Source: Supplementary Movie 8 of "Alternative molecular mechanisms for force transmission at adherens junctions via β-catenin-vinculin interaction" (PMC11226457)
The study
The authors use cultured MDCK (dog kidney epithelial) cells to study how adherens junction proteins, including α-catenin, β-catenin and vinculin, take part in linking neighbouring cells mechanically.

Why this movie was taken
It is a fluorescence recovery after photobleaching (FRAP) test of β-catenin turnover at cell-cell junctions in a monolayer. Three labelled panels, left to right: MDCK wt; α-catenin knockdown (a-catKD); α-catenin knockdown expressing vinculin-T12, a constitutively active vinculin mutant (a-catKD+T12). By the Methods, the signal is β-catenin-eGFP, with vinculin constructs tagged red; the movie caption instead mentions vinculin GFP constructs, so the tags are not fully certain. The display appears inverted: darker means more fluorescence. By the Methods, a small region is bleached with a 488 nm laser after the fourth image. Spinning disk confocal, 60x objective. The printed clock runs from 0 to 124 s over 125 frames, about 1 s apart (the caption says 2 s). No scale bar is visible in the frames supplied.

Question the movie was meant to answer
How does junctional fluorescence change over time after bleaching, and is it alike or different in the three conditions?

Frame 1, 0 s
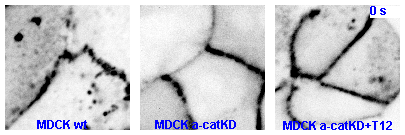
These epithelial cells hold together through adherens junctions, where E-cadherin from neighbouring cells binds across the gap and carries β-catenin on its cytoplasmic tail. From other work, α-catenin normally links β-catenin to actin and, when stretched by actomyosin pulling, opens a site that recruits vinculin, which adds a further actin link. The T12 mutations weaken vinculin's head-tail autoinhibition, so the α-catenin knockdown expressing it asks whether active vinculin can act at junctions with little α-catenin. Bleaching will test how readily β-catenin at a contact is replaced, by exchange with the cytosol, by sliding of cadherin complexes along the membrane or by vesicle traffic.

At 0 s the junctions are still unbleached, and β-catenin is concentrated at cell borders in all three conditions, so losing most α-catenin does not prevent it from gathering there, as expected if cadherin holds it. The wild-type contact is jagged and clustered, with nearby intracellular puncta that may be endocytic or secretory vesicles. The knockdown cells have strong contacts beside very faint ones, probably because neighbours express different amounts of the reporter. The T12 cells carry β-catenin along mostly continuous, fairly straight borders. These static patterns do not yet reveal turnover or tension.

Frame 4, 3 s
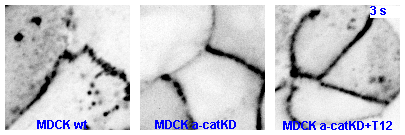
In all three conditions the junctions keep their arrangement of β-catenin over these last images before the bleach. The wild-type clusters, the unequal knockdown contacts and the straight T12 borders all keep their shape. The brightest contacts are clipped in this display, so their amount cannot be followed, but the unclipped parts of the contacts change by no more than about 5%. A constant level fits either stably bound protein or fast exchange in which arrivals balance departures, and only bleaching can tell these apart. It does show that junction movement and imaging-induced fading are slight on this timescale.

What does move is intracellular. Inside the wild-type cell, the loose, curved end of a chain of puncta near the junction gathers into a compact spot within about a second or two, and a faint smear beside the larger puncta becomes a distinct spot. This fits mobile vesicles or tubules carrying cadherin–catenin complexes, though motion into the focal plane could look the same. No punctum visibly leaves or joins the junction, so these frames do not show that traffic supplies it.

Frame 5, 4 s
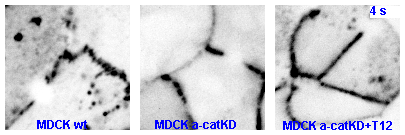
The laser has destroyed the eGFP on β-catenin in one stretch of junction in each condition, without necessarily removing the protein: a gap now interrupts the wild-type contact, the strong knockdown contact, and the far end of a straight T12 border, partly under the clock. The adhesion itself probably persists, since the flanking junction segments stay in place and do not recoil.

Little labelled β-catenin has refilled the gaps in this first image. The surviving ends stop fairly abruptly, so junctional complexes have not spread far sideways, although the wild-type stretch just beyond the gap is thinner and fainter, probably from partial bleaching at the beam's edge.

In the wild-type cell with the brighter cytoplasm, the loss fades gradually outward into the cytosol. This fits either the beam's halo or soluble β-catenin diffusing through it, and a smaller fluorescent pool nearby could slightly limit recovery. One image cannot rank turnover among conditions.

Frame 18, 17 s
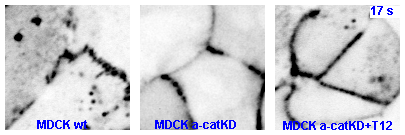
Two pools of β-catenin now separate by speed. In wild type, the cleared patch of cytosol refills steeply in the first seconds and then more slowly, reaching about 40% of the level elsewhere in the same cell by 10 s and 55–60% by 17 s, and the edge between the brighter and dimmer cell reappears. This fits soluble β-catenin moving in from the rest of the cell, and supports diffusion as part of the earlier cytosolic fading; the slower part suggests that some of this signal is bound or membrane-associated. The junction itself stays largely empty: its flanking clusters keep their positions and do not spread into the gap, so little labelled β-catenin has bound there or slid in, even with mobile protein alongside.

In the α-catenin knockdown, a faint, thin line of β-catenin spans the gap by about 10 to 13 s, still far weaker than the flanks. Cytosolic exchange or looser, laterally diffusing cadherin complexes could supply it. The visible T12 gap also begins to gain signal by 13–17 s, about half as much as the knockdown and just discernible. That hints at faster early exchange in the knockdown, but differing reporter levels and bleach depths prevent a firm ranking.

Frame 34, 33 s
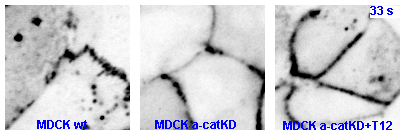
Β-catenin is now returning to the bleached contacts in all three conditions, most clearly in the α-catenin knockdown. There the faint thread spanning the gap strengthens gradually into a continuous thin line, at most about a quarter of its pre-bleach signal and still weaker than its flanks. The flanking segments keep their positions, so adhesion persists while its β-catenin is replaced. The line gains along its length rather than advancing as a sharp front, which favours exchange from the cytosol, though rapid lateral diffusion of cadherin complexes could look similar.

The wild-type gap is no longer quite empty: a faint, patchy line now traces the border, with the neighbouring clusters still in place. This suggests slow partial replacement. In T12, a thin, faint line now bridges the visible gap from the surviving end toward the clock, at least as strong as the wild-type line. Active vinculin therefore does not lock this junction against exchange. Knockdown recovery looks furthest along, but this is one contact per condition.

Inside the wild-type cell, individual puncta brighten and dim within seconds, one strengthening around 25–30 s then fading, probably vesicles crossing the focal plane. None visibly delivers β-catenin to the gap.

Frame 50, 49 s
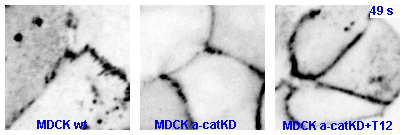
The three contacts now differ in pace: β-catenin return slows in the α-catenin knockdown but continues steadily in wild type and T12. The knockdown line gains only slightly and stays well below its flanks. Much of the original β-catenin there is therefore probably still bound, bleached, to cadherin that has not left. The wild-type border becomes more continuous while its neighbouring clusters hold their position, consistent with slow exchange within an anchored junction. The thin T12 line also strengthens, gaining about as much as wild type.

The unbleached knockdown flank nearest the cell vertex changes too: its even band breaks into beads, with a persistent bead left at the edge of the gap. β-catenin there may be clustering or redistributing where actin anchorage is weak. In T12, one straight border weakens where it meets the others without leaving them.

Inside the wild-type cell, the compact punctum at the top of the chain loosens between about 36 and 41 s into an elongated streak, which then persists. A vesicle becoming tubular, separating vesicles or a focus shift could explain this. A T12 punctum also fades by about 46 s. Neither visibly feeds a bleached junction.

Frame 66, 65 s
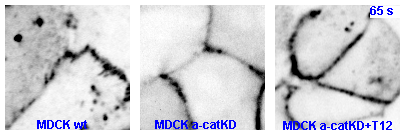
Β-catenin keeps returning to the wild-type and T12 contacts while the knockdown has nearly levelled off. The wild-type and T12 lines each strengthen visibly, and the knockdown thread gains little more, still well below its flanks. All three remain under about a third of their pre-bleach signal, so a large, slowly exchanging bound fraction probably remains in each. In wild type, the surviving cluster nearest the vertex begins to edge into the gap, so sliding or reshaping of the contact may now add to local exchange. The knockdown flank beside the vertex keeps thinning faster than its other contacts, more than imaging-induced fading explains.

Wild-type traffic is more active. A new punctum appears in open cytoplasm at about 60 s and moves toward the nearby contact until 64 s. By 65 s only a faint smear remains. This could be a vesicle carrying cadherin–catenin to the junction, but it could equally have left the focal plane, and the contact gains no distinct spot. Deeper in the cell, the elongated streak condenses at one end into a compact spot by 65 s, so its earlier loosening was reversible, and a large punctum shifts slightly between about 54 and 60 s.

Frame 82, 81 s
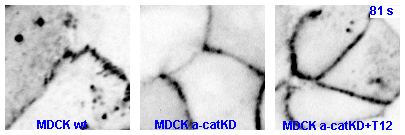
Β-catenin return is now slow in all three bleached contacts, each gaining only a few per cent of its pre-bleach signal, so most of what is missing is probably bound in complexes that turn over on a scale of minutes or longer. The thin knockdown line, the fainter wild-type line and the T12 line visible beside the clock all span their gaps. In wild type, the surviving cluster nearest the vertex has crept further into the gap while the vertex itself stays put, and oblique spikes along the unbleached contact become longer and more distinct. Actin bundles pulling on cadherin clusters, or interdigitating membranes, could shape both.

In T12, the thick curved border thins where it meets the straight borders, leaving a narrow neck from about 70 s, while the lower straight border, weakly joined before, reconnects. The neck keeps strong β-catenin signal, so this is not a break. The image sharpens at the same time, so a focus shift probably contributes. Adhesion appears intact.

Trafficking continues: a small T12 punctum beside a brighter one fades by 81 s, and the wild-type puncta rearrange slightly. None visibly reaches a bleached contact.

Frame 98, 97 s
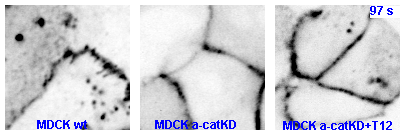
Inside the wild-type cell, a β-catenin-carrying compartment appears to divide. The compact punctum at the junction-facing end of the chain stretches by 84 s, becomes a two-lobed body by 86 s, and resolves into two spots by 87 s. The outer one stays nearest the contact while the other drifts back toward the chain by about 92 s, after which both move little. Each ends up fainter than the original, as expected if endosome fission shared out the cargo, probably as motors pulled a tubule apart. Two overlapping vesicles separating, with some focus change, could look the same. Neither reaches the junction, so this shows membrane remodelling rather than delivery.

The bleached contacts diverge slightly. The wild-type line keeps strengthening and becomes nearly continuous, as the surviving cluster beside it creeps further into the gap and the bleached stretch bends from its straight course. The knockdown line is steady, and the visible T12 line gains a little. All three now hold roughly a quarter to a third of their pre-bleach signal. No punctum arrives as the wild-type line gains, which favours exchange from the cytosol or movement along the membrane over vesicle delivery.

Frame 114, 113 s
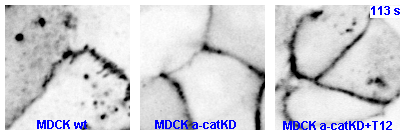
In the wild-type cell, β-catenin-carrying vesicles near the contact change partners or focus within seconds. The outer product of the apparent division holds steady until about 102 s and dims by 104–105 s, as a second spot appears beside it. By 107–109 s this neighbour strengthens while the original spot disappears. At 110 s an abruptly stronger, slightly elongated body sits at the original position, and it is compact and round by 113 s. Two vesicles docking and fusing could explain this, but so could separate vesicles moving through the focal plane, so the bright body need not be the same compartment. The two nearest puncta fade meanwhile, which argues against a uniform focus shift. Because these signals can change this fast, the earlier dimness is weaker evidence that fission shared out cargo.

In T12, the pair of puncta gives way between 110 and 113 s to several smaller spots, probably vesicles separating or entering focus.

No punctum visibly reaches a bleached contact. The wild-type line still gains slowly as the neighbouring cluster slides on into the gap; the knockdown line gains only slightly and the visible T12 line barely changes. All remain near a third of their pre-bleach signal or less, so the slowly exchanging junctional pool persists.

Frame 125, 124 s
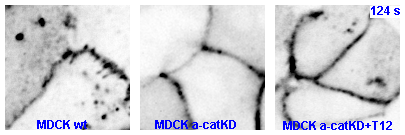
The brightened wild-type compartment now loses its β-catenin signal almost where it stands. It stays strong and round until about 118 s, then fades over roughly 5 s to a faint smear while the junction gains no new spot. A vesicle leaving the thin focal plane explains this most simply, and it weakens the fusion suggested for its sudden brightening, although loss or dispersal of cargo remains possible. Its nearest neighbour strengthens over the same seconds while the next one fades, so the vesicles probably move independently in depth rather than the whole cell shifting focus.

The bleached contacts end the movie incompletely recovered but similar: thin lines span the wild-type, knockdown and visible T12 gaps, each at about a third of its pre-bleach signal or less. Clipping of the original contacts makes even that an upper limit. β-catenin therefore keeps a large, slowly exchanging junctional pool over two minutes, even with α-catenin depleted, which fits retention by cadherin. In wild type, the surviving cluster has advanced across about a quarter of the original gap, so part of its refilling is movement of the contact rather than molecular exchange. The early lead of the knockdown is only a hint; ranking the conditions needs normalised recovery curves from many junctions.

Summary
E-cadherin holds β-catenin at contacts between MDCK cells, and bleaching shows how readily that β-catenin is replaced. Before bleaching (0–3 s), β-catenin lines contacts in all three conditions, so strong α-catenin depletion does not prevent its recruitment. Bleaching at 4 s clears one stretch per condition while the flanking junction holds its place. Wild-type cytosol refills over tens of seconds, reaching 55–60% of the level elsewhere in that cell by 17 s, but the junction lags. A thin knockdown line appears by 10–13 s, with faint T12 and wild-type lines by 33 s.

The knockdown line rises early and then slows, whereas the wild-type and T12 lines climb more steadily. All three end near a third of their pre-bleach signal or less, consistent with a mobile fraction exchanging beside a longer-lived, cadherin-bound pool. From about 50 s a wild-type cluster also creeps into the gap, narrowing it. Wild-type puncta keep moving, and one apparently divides at 84–87 s, but none visibly supplies a bleached contact.

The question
The movie answers this partly. In all three conditions, junctional β-catenin drops at 4 s, returns slowly and remains below its flanks at 124 s. The 17, 49, 97 and 124 s frames show this best. At 17 s the signal above cytoplasm has returned to about 14% of pre-bleach in the knockdown, 7% in T12 and 4% in wild type; by 124 s it is about 30–34% in all. These are upper limits, because the original contacts are clipped in the display. I see a possible early lead in the knockdown but similar, incomplete recovery by the end, and no convincing effect of α-catenin loss or active vinculin on how much returns. In pancreatic cancer cells about 60% of junctional E-cadherin-GFP was immobile, and removing its cytoplasmic domain lowered this (PMC4728362), so an effect of weaker actin linkage remains plausible. There is one contact per condition, bleach depths and expression differ, flanks fade, the wild-type contact moves, the clock hides part of the T12 site, and the times double if the caption's 2 s interval is right.

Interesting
1. Wild-type clusters remodel as the contact recovers. One oblique spike exists at 0 s and others become distinct along the unbleached contact between about 45 and 75 s, while the cluster beside the gap slides across about a quarter of it between 50 and 124 s, with its vertex fixed. Actin bundles may be pulling on clusters, or the membranes may be interdigitating. I am fairly sure of the sliding, less so of the spikes' growth because focus shifts slightly, and unsure of the cause. Imaging F-actin alongside, with and without myosin inhibition, would test this.

2. The knockdown flank nearest the cell vertex becomes beaded from about 25 s and ends roughly 30% weaker than soon after the bleach, while other knockdown contacts lose about 5–15% and focus is steady. Cadherin complexes may diffuse sideways when actin anchorage is weak, but a strong bead persists at the gap edge, so simple drainage into the gap is not the obvious explanation; clustering is another. My confidence is good for the change and low for the cause. Photoactivated E-cadherin and β-catenin, tracked along the contact, would separate sliding from cytosolic exchange.

3. In T12, one straight border weakens where it meets the others at about 25–50 s and is rejoined by about 70 s, as the curved border beside it thickens and thins again. Active vinculin may permit reversible vertex remodelling without loss of adhesion, but the image softens and sharpens over the same period. My confidence is moderate for the change and low for vinculin's role. Z-stacks with a membrane marker, compared with knockdown alone, plus laser cuts to measure tension, would test it.

